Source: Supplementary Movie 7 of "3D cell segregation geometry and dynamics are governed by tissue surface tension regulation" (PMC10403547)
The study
The authors mix two cell types in suspension, in pairs of human or fish cell lines, primary fish keratinocytes or zebrafish germ layer progenitors. They film how the cells arrange themselves in 3D aggregates and test the role of actomyosin contractility.

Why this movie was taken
It compares untreated and drug-treated mixtures of one human pair. A431 epithelial carcinoma cells are red (CellTracker Red) and HT1080 fibrosarcoma cells are green (CellTracker Green); the dyes only mark cell type. Left: untreated (Ctrl). Right: with Y27632, an inhibitor of Rho kinase (ROCK), which activates non-muscle myosin 2; the paper gives 50 µM for this pair. Cells sit in non-adherent agarose wells. Each view is a 3D reconstruction, inside a drawn box, from structured-illumination optical sections 10 µm apart. Images were recorded every 10 min; the printed clock, time after mixing, runs from 1.5 to 26.5 h. Some frames in the file may be repeats. Scale bars 100 µm.

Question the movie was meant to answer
How does the arrangement of the two cell types change over time, and does ROCK inhibition alter its pace or final layout?

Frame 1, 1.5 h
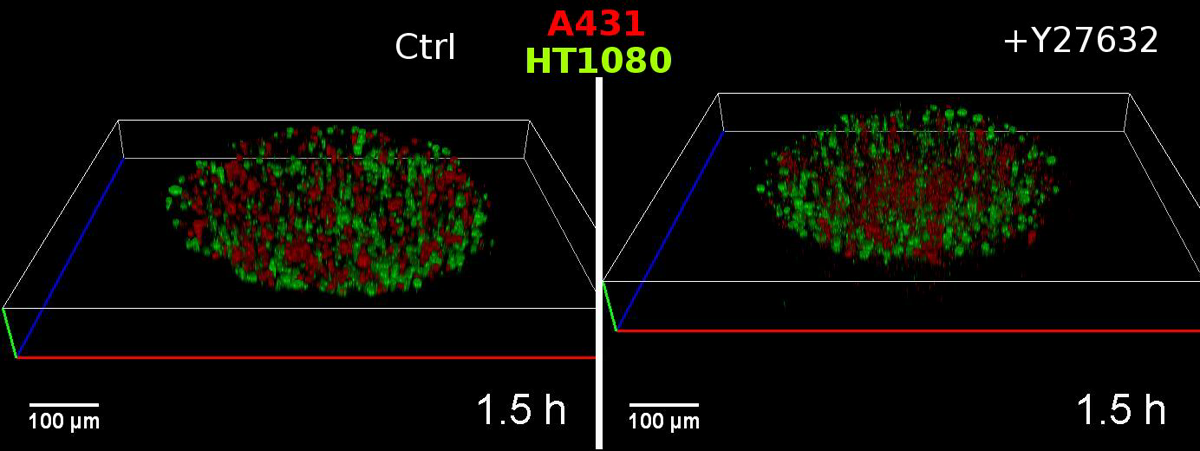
Two human tumour lines are starting to build a shared tissue. A431 carcinoma cells are epithelial and bind one another mainly through E-cadherin, whereas HT1080 fibrosarcoma cells are mesenchymal and rely largely on N-cadherin, as known from other work. Because the agarose offers no foothold, cells can only grip and crawl over each other. Cadherin contacts hold neighbours together, while myosin 2 under the cortex sets how strongly each cell rounds up, pulls on contacts and moves past others. In other mixtures, differences in adhesion and cortical tension make like cells gather, often with the more cohesive, contractile type inside. Y27632 blocks ROCK and so lowers myosin activity, testing whether contractility drives sorting or merely sets its pace.

At 1.5 h neither mixture has sorted. Both are broad, loose discs, with rounded single cells still distinct at the rim and both types intermingled throughout. In the control, the close-up shows small like-cell clumps of both types, which could be early adhesion or chance neighbours. In the drug-treated mixture, A431 cells look somewhat more frequent centrally and HT1080 cells toward the margin; uneven settling probably explains this as well as early sorting would, so it should be treated as a starting bias.

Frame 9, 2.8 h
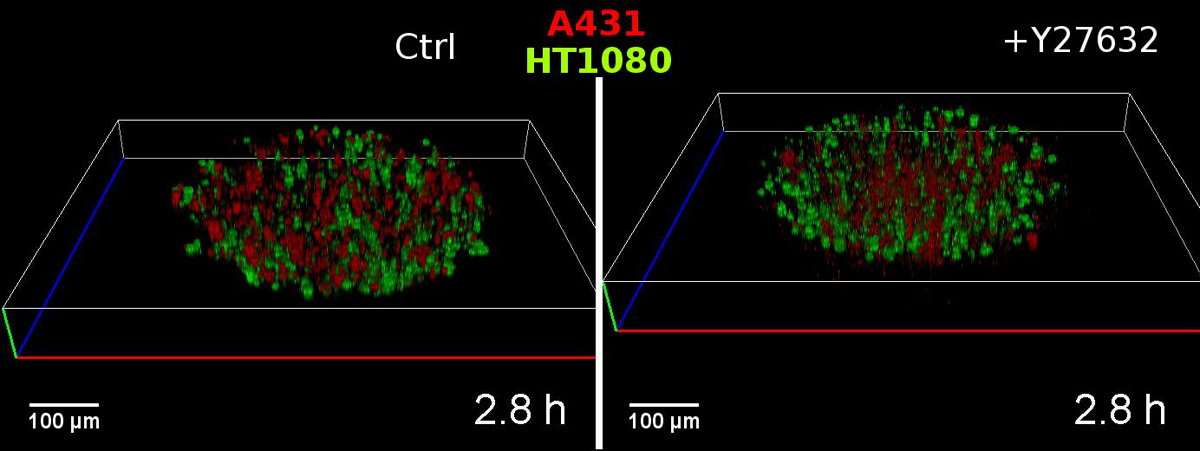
Over these 80 minutes the control cells are mainly consolidating local contacts, while the mixture as a whole stays unsorted. Rounded cells along the control rim draw into small clumps of either type, leaving notches in a once smoother margin, and neighbouring HT1080 cells inside merge into somewhat more continuous patches. An A431 cluster near the front persists, so at least some like-cell contacts are stable. New cadherin contacts, tightened by cortical myosin, would probably pull neighbours together this way before cells travel far; E-cadherin and myosin themselves are not visible here.

The Y27632-treated disc keeps nearly the same outline, with many rim cells still individually distinct and its central A431 bias little changed. Weaker cortical pulling could explain this slower remodelling, but the two aggregates started differently and the interval is short, so a drug effect on sorting cannot yet be claimed.

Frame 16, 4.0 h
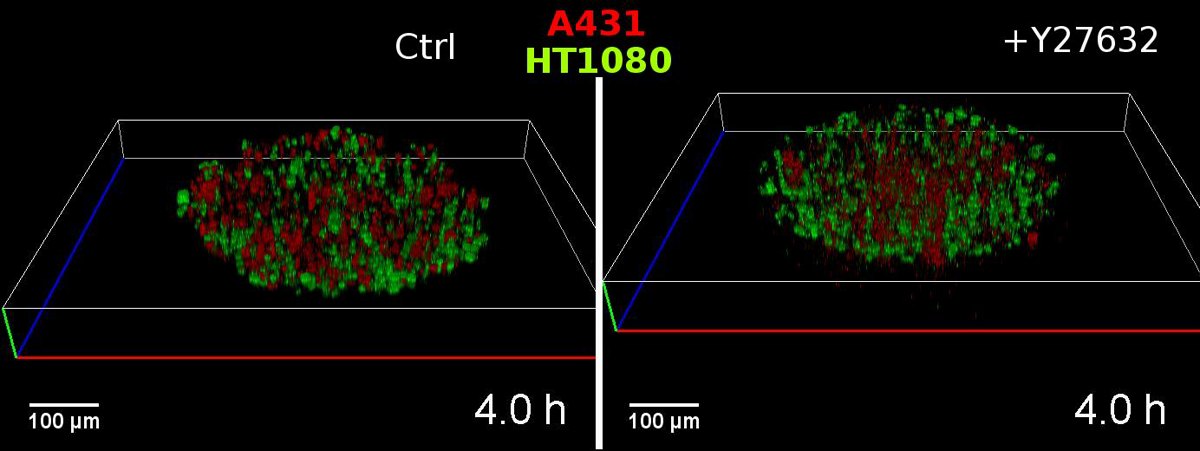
The control cells are now pulling loose rim groups into the main mass, while like-cell patches coarsen locally. A small mixed cluster that projected from one side no longer stands apart, and the margin there is smoother, so the earlier notching looks like a passing stage of compaction. Nearby, HT1080 cells hold together as a compact knob, and others form a broader patch along the front edge. A431 groups inside also look somewhat more continuous. Cadherin contacts that spread and then tighten under cortical myosin would probably do this, by joining neighbouring clumps rather than by long-distance migration. Both types still reach the surface, so neither has become the core or the envelope.

The Y27632-treated aggregate keeps almost the same outline and its original central A431 bias, with many rim cells still separate. This fits slower contractile remodelling, but not a block of sorting: its HT1080-rich margin was present from the start, so position alone cannot show how much sorting has occurred.

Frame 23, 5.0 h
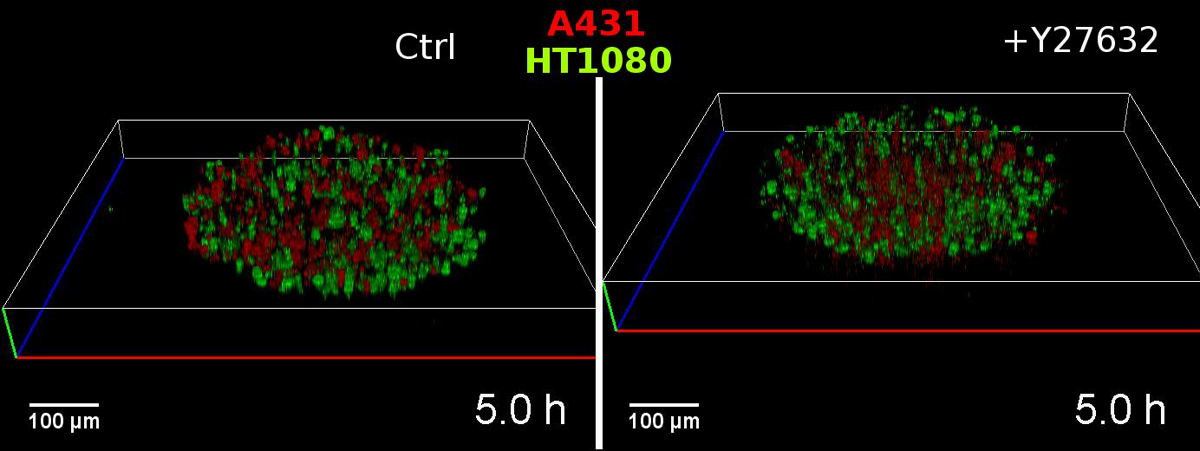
The control cells keep exchanging neighbours while the aggregate rounds up, so early clumping is reversible rather than a steady march toward separate domains. The HT1080 knob at one side loses its prominence over the hour, and an A431 group gathers at the margin just beside it. The HT1080 patch along the front also becomes less continuous, with A431 cells among it, which corrects my earlier reading of steady coarsening there. Inside, compact HT1080 clumps sit between irregular A431 groups. Young cadherin contacts are probably still weak enough for cortical pulling to break some and make others; cells rolling into or out of view could add to the apparent turnover. With A431 still at the surface, neither type has taken the core.

The Y27632-treated aggregate changes less: its outline, separate rim cells and central A431 bias persist. Reduced myosin pulling would slow neighbour exchange in this way, but the starting bias still prevents a judgement on sorting.

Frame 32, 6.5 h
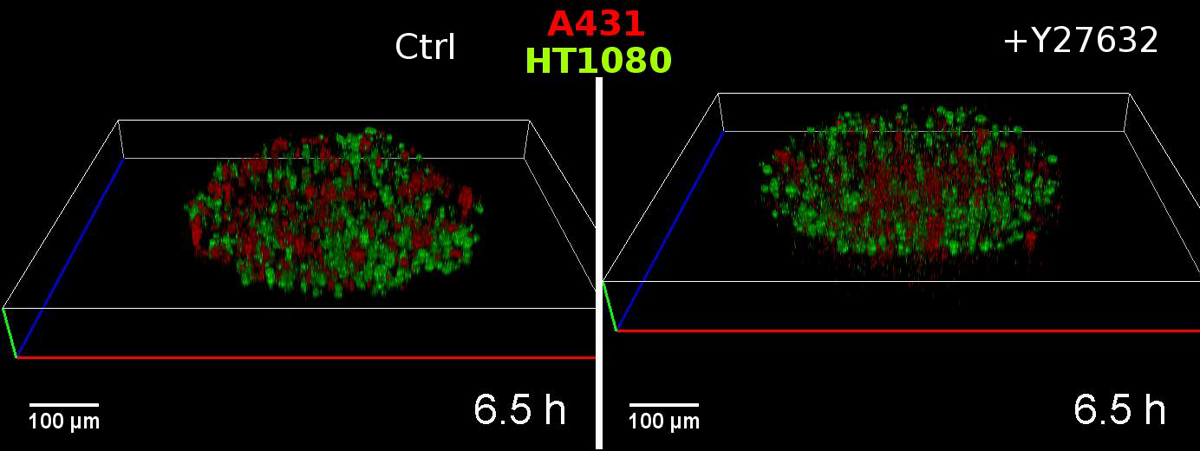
The control cells now behave as small cohesive groups that contract and are then drawn back into the mass. At the end opposite the knob I described at 4.0–5.0 h, HT1080 cells that were loosely lobed at 5.0 h round into a compact dome by about 5.3–5.7 h, then flatten back into the neighbouring tissue by 6.2–6.5 h, with a few A431 cells among them. Just behind the dome, an A431 clump persists at the margin while nearby A431 cells form a more continuous patch, and HT1080 cells broaden their domain inside the front. At the other end, A431 cells draw into a tall, narrow clump along the margin, and by 6.5 h a gap has opened between it and the cells behind. Cortical myosin probably rounds each group, while adhesion to neighbours spreads it again; where links to the mass are few, the same pull would open such a gap. Both types still occupy the surface.

The Y27632-treated cells show no comparable cycle. Their outline, separate rim cells and central A431 bias persist, consistent with weaker contractile pulling but still not proof of slower sorting.

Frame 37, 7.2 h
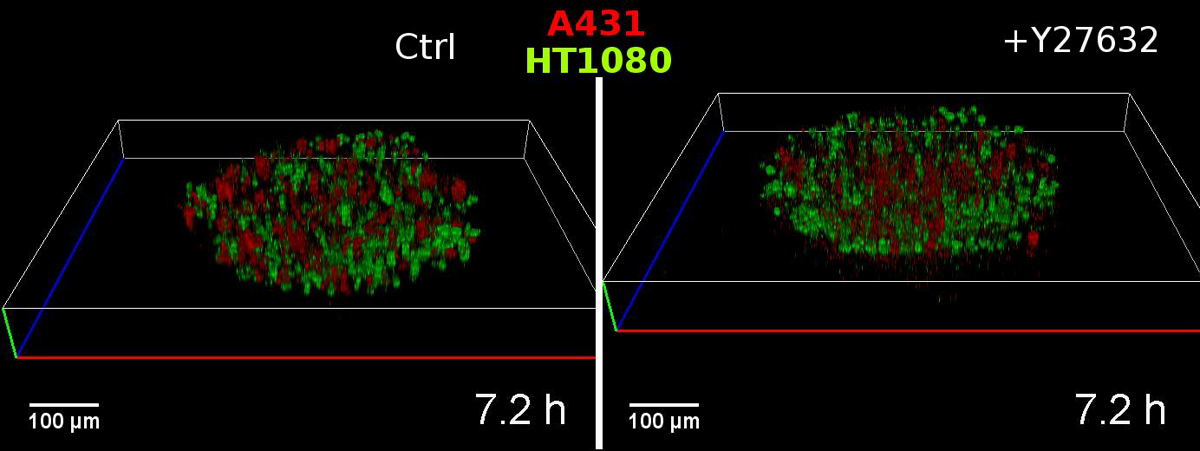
The control cells are tightening into separate cohesive groups, and this opens gaps between groups as well as joining cells within them. At one end, a few HT1080 cells with an A431 clump at their tip come to stand apart from the main mass by 7.2 h, divided from it by a cleft that was partly filled at 6.5 h. Just inside, A431 cells gather into a denser clump that reaches the margin, while the broad HT1080 domain along the front persists. Stronger contacts and cortical tension within clumps would probably pull weaker links between them apart, though drift of the end group is possible. Notching is thus not the passing stage I proposed at 4.0 h; it recurs as groups contract. Both types still reach the surface.

In Y27632, the outline and central A431 bias hold, but HT1080 cells along the front now form a more continuous band. If it lasts, like-cell contacts can still grow with ROCK inhibited; one interval cannot settle that.

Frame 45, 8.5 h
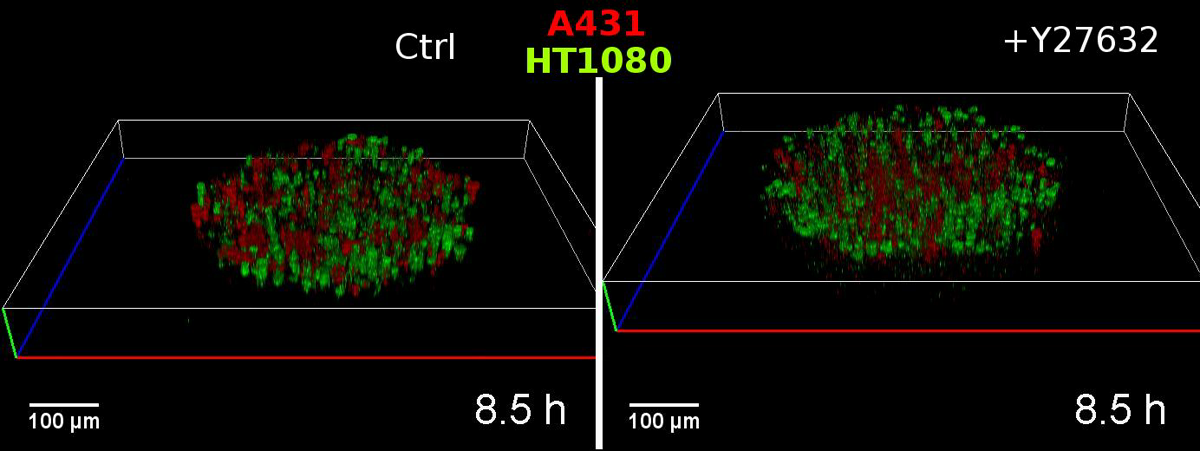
The control aggregate is pulling its outlying groups back in and rounding up, while like-cell patches inside coarsen. The A431-tipped end group that stood apart at 7.2 h has rejoined by about 7.7 h, and its tip has drawn inward by 8.5 h, so the cleft was a temporary gap and the group had probably not broken free. At the opposite end the HT1080 knob is again less prominent, while the A431 clump beside it stays compact at the margin. Inside, A431 cells near the front now form broader, denser patches, bordered by a fairly continuous HT1080 strip along the edge. Fusion of neighbouring clumps, as adhesion spreads contacts and cortical tension shortens the exposed surface, would probably do this. With A431 still exposed at both ends, there is no core and envelope yet.

In Y27632, the HT1080 front band persists but A431 cells still interrupt it. The outline, the separate rim cells and the central A431 bias barely change, which again fits slower remodelling without showing that sorting is blocked.

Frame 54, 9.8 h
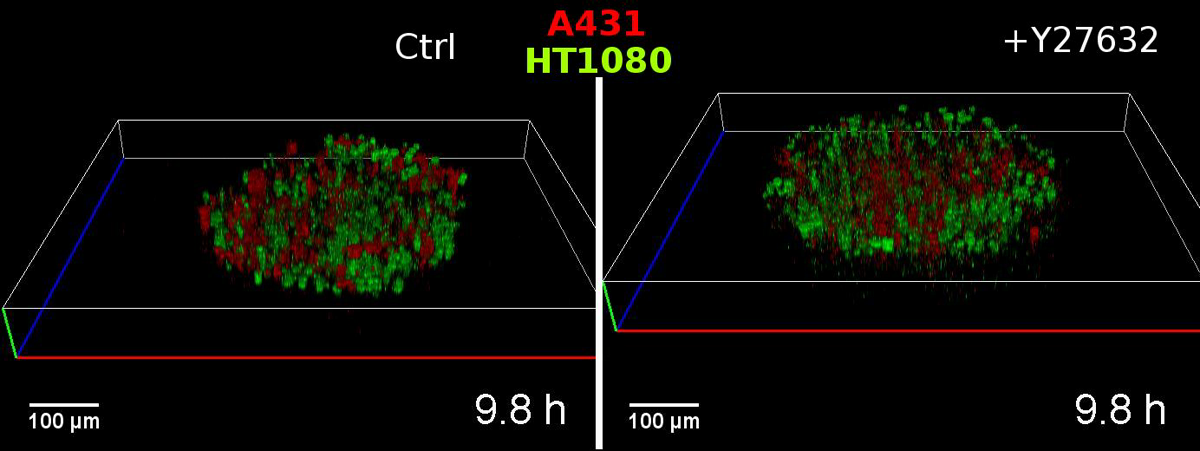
The control cells are now drawing the whole aggregate together, while the arrangement inside it is still being reshuffled. Both ends move inward and the aggregate narrows by about 5–7% in this interval, adding to a shrinkage that has been under way since the start. Near the front, HT1080 cells appear as a rounded domain with A431 cells in an arc around part of it at 9.2–9.3 h, but the next image no longer shows this ring, so it was a passing arrangement. By 9.8 h A431 cells instead form a short band along the inner side of the front HT1080 cells, which reads as a sharpening boundary. The broad A431 patches I noted at 8.5 h have partly broken up. Contacts pulled in by cortical myosin would probably compact the mass in this way before like-cell adhesion has fixed any large domain. A431 cells are no more central than HT1080 cells and remain exposed at both ends, so neither an inner core nor an envelope has begun to form.

The Y27632-treated cells keep their outline, separate rim cells and central A431 bias, with no measurable narrowing. Small HT1080 clumps look brighter and denser at the front only at 9.8 h, so local clustering there is tentative. The contrast increasingly suggests that ROCK activity speeds remodelling and compaction, without showing that it determines the final layout.

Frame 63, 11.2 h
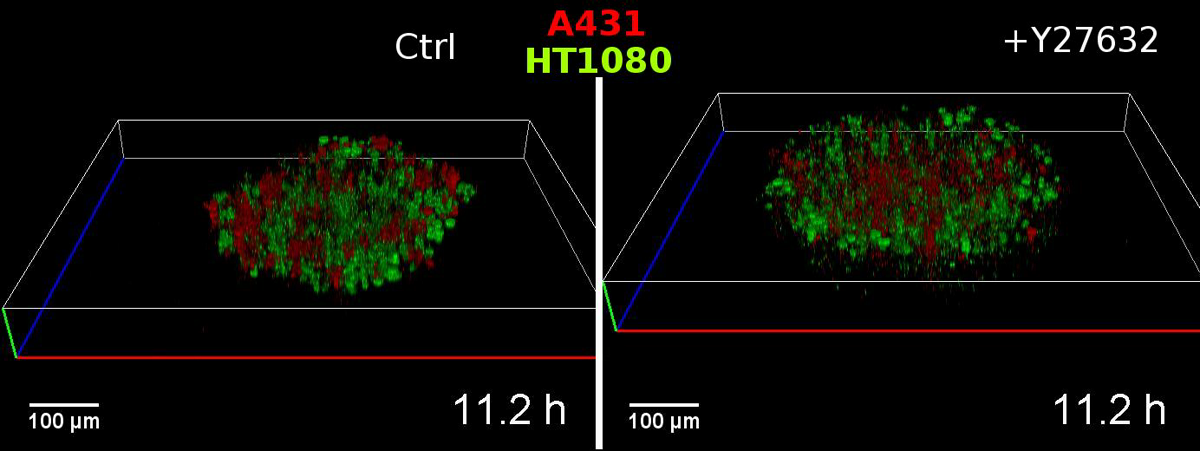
The control cells are coarsening into larger like-cell territories, but the borders between them are still being remade. By 10.5–10.7 h, A431 cells near one end form a broad, nearly continuous patch around an HT1080 island, while HT1080 cells occupy a wide central domain. An A431 clump at that tip stands apart from about 10.3 h and is drawn back by 11.2 h, another cycle of separation and recapture. A dark gap that opens between domains also largely closes, probably as contracting groups strain weak contacts that later re-form, though poor signal from deeper cells could exaggerate it. The A431 band I read at 9.8 h as a sharpening boundary shortens and then breaks into clumps, so that border was not stable. Both types remain exposed, without an envelope.

In Y27632, the outline and central A431 bias persist. The brighter HT1080 clumps at the front fade, so they do not support new clustering there. Remodelling remains visibly slower with ROCK inhibited.

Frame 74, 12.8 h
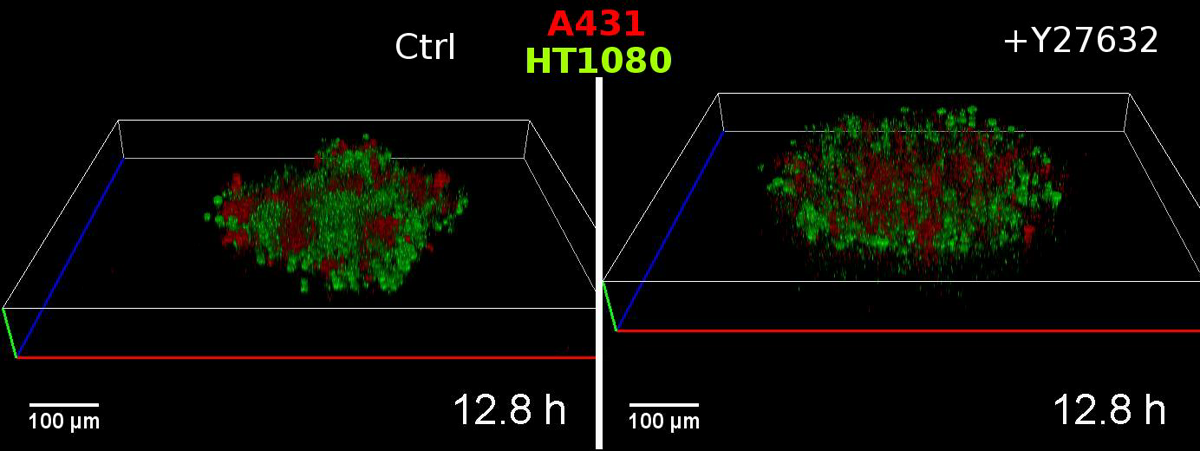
The control cells are now sorting into a clearer pattern, with discrete A431 islands set in an increasingly continuous HT1080 domain. Like-cell patches grow distinctly larger in this interval, the first lasting rise in their size. By about 11.8 h scattered A431 groups gather into a rounded island toward one end, which is still there at 12.8 h. On the other side of the central HT1080 domain, A431 cells consolidate into a thick band. Strong A431–A431 adhesion, with cortical tension minimising the mixed border, would probably produce such compact islands. The aggregate also loses about a tenth of its projected area, and by 12.8 h indentations set off a mostly HT1080 lobe at the rear, so contraction is reshaping the mass unevenly instead of simply rounding it.

Coarsening has not yet become positioning. HT1080 cells occupy more of the front margin as A431 clumps there shrink, but they also fill the middle, and A431 cells are at least as peripheral as HT1080 cells, exposed at both ends.

In Y27632, the outline and separate rim cells persist. Central A431 cells look slightly clumpier at 12.8 h, tentative evidence of slow like-cell clustering despite ROCK inhibition.

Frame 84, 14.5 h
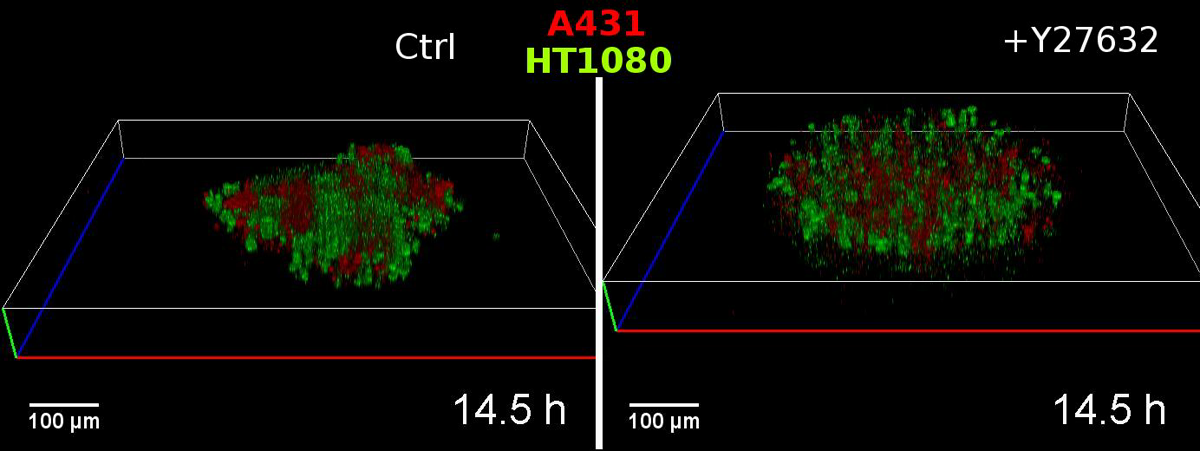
The control cells keep a stable large-scale pattern while its smaller pieces are still exchanged. The thick A431 band beside the central HT1080 domain lasts throughout, and by 14.5 h it has become shorter and more compact. The HT1080 domain broadens beside it. Strong contacts and tension along the shared border would probably maintain these larger territories. Clefts now divide the mass into lobes, at the rear and at both ends, as if each cohesive territory were contracting somewhat on its own.

The A431 island I described at 12.8 h thins and breaks up by about 14.0 h, so it was less stable than I suggested. Rounded A431 clumps also reappear at the front by 13.2 h, dwindle, and one is present again at 14.5 h. A431 cells cap the rear lobe by 14.2 h. HT1080 cells line more of one tapering end, but the middle is also mostly HT1080 while A431 cells sit toward the ends and rear. The cells have thus separated by type, and the mass has lost well over a third of its projected area, before either type has clearly taken the inside.

In Y27632, the broad outline and intermingling persist, and the central clumping has not clearly advanced. ROCK inhibition still goes with slower coarsening and little rounding up.

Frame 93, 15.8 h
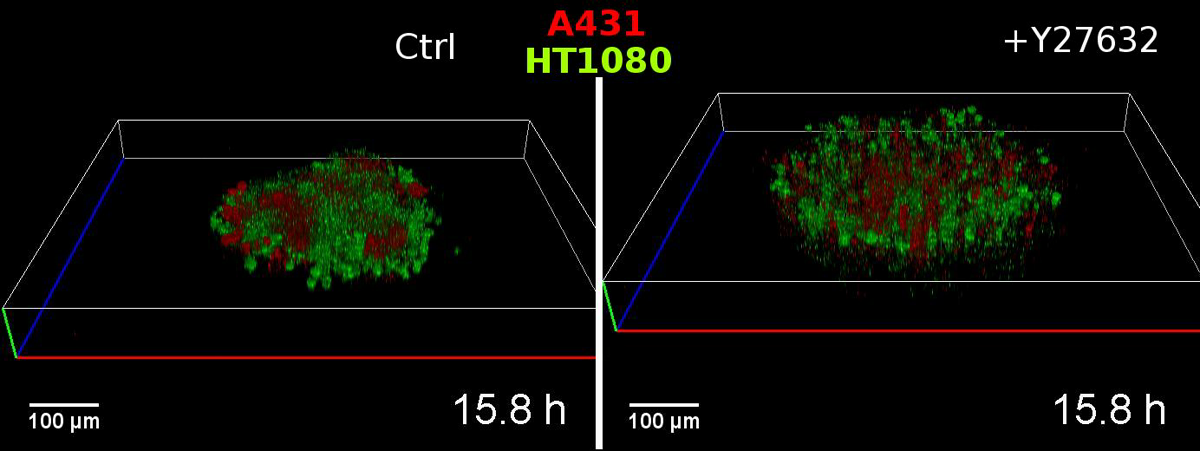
The control cells are drawing the lobes together, and A431 territories now begin to lie deeper than HT1080 ones. The rear lobe flattens by 15.2 h. The notch between the front and the end beside it persists until 15.3 h, then narrows by 15.5 h as HT1080 cells line that side, and the outline becomes a smoother oval in this oblique view. Adhesion across the gap, with cortical tension reducing exposed surface, would probably do this.

The A431 clump at the front margin gives way by 14.8 h to a larger patch further in. It becomes a compact island by 15.5 h, with HT1080 cells between it and the edge, so local enclosure is beginning there by inward movement, by HT1080 cells spreading over it, or both. Across the whole aggregate A431 cells become more central and HT1080 cells less so, reaching about equal shares of the middle by 15.5 h. The thick A431 band persists, but rounded A431 clumps crowd the opposite end at 15.8 h, so the HT1080 envelope remains incomplete.

The Y27632-treated aggregate barely changes, still broad and intermingled, so ROCK inhibition continues to go with little compaction or coarsening.

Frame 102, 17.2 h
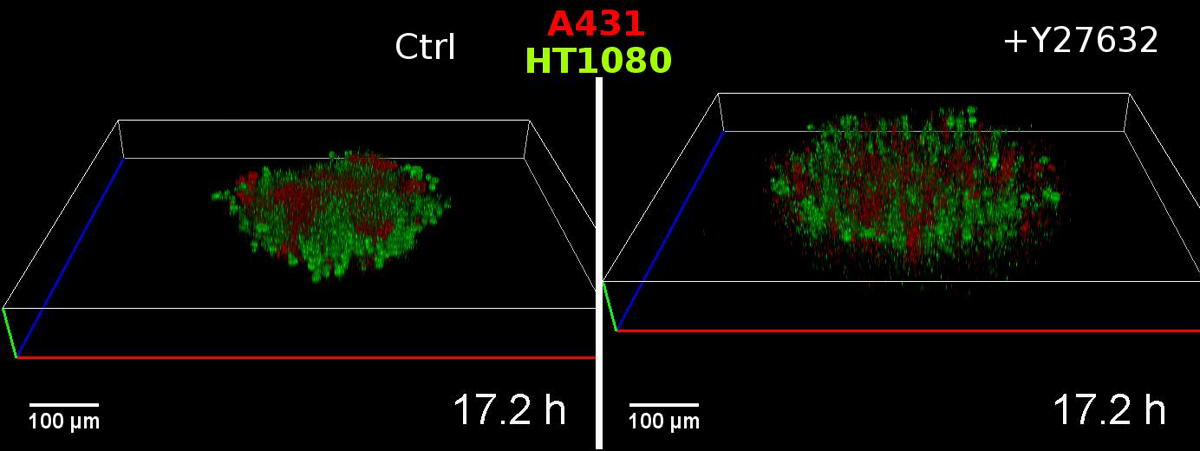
The control cells are moving toward an A431-inside, HT1080-outside layout, though the enclosure is still partial. A431 cells now hold a larger share of the middle than HT1080 cells do, reversing the balance of two hours earlier. By 16.2 h most of the rounded A431 clumps that crowded one end have left that margin, and HT1080 cells form its tapering tip. The thick A431 band persists further in. HT1080 cells also keep lining the front, with the A431 island behind them; that island is compact at 16.2–16.7 h, then smaller by 17.2 h, as if being covered or sinking. Stronger A431 cohesion and cortical tension would probably draw A431 groups inward while HT1080 cells spread around them. A431 cells remain exposed at the rear and beside the tip. Both ends are pointed by 17.2 h, so the mass still deforms as its groups pull.

In Y27632, the broad, intermingled arrangement and central A431 bias are essentially unchanged, with no comparable clearing of A431 cells from the margin.

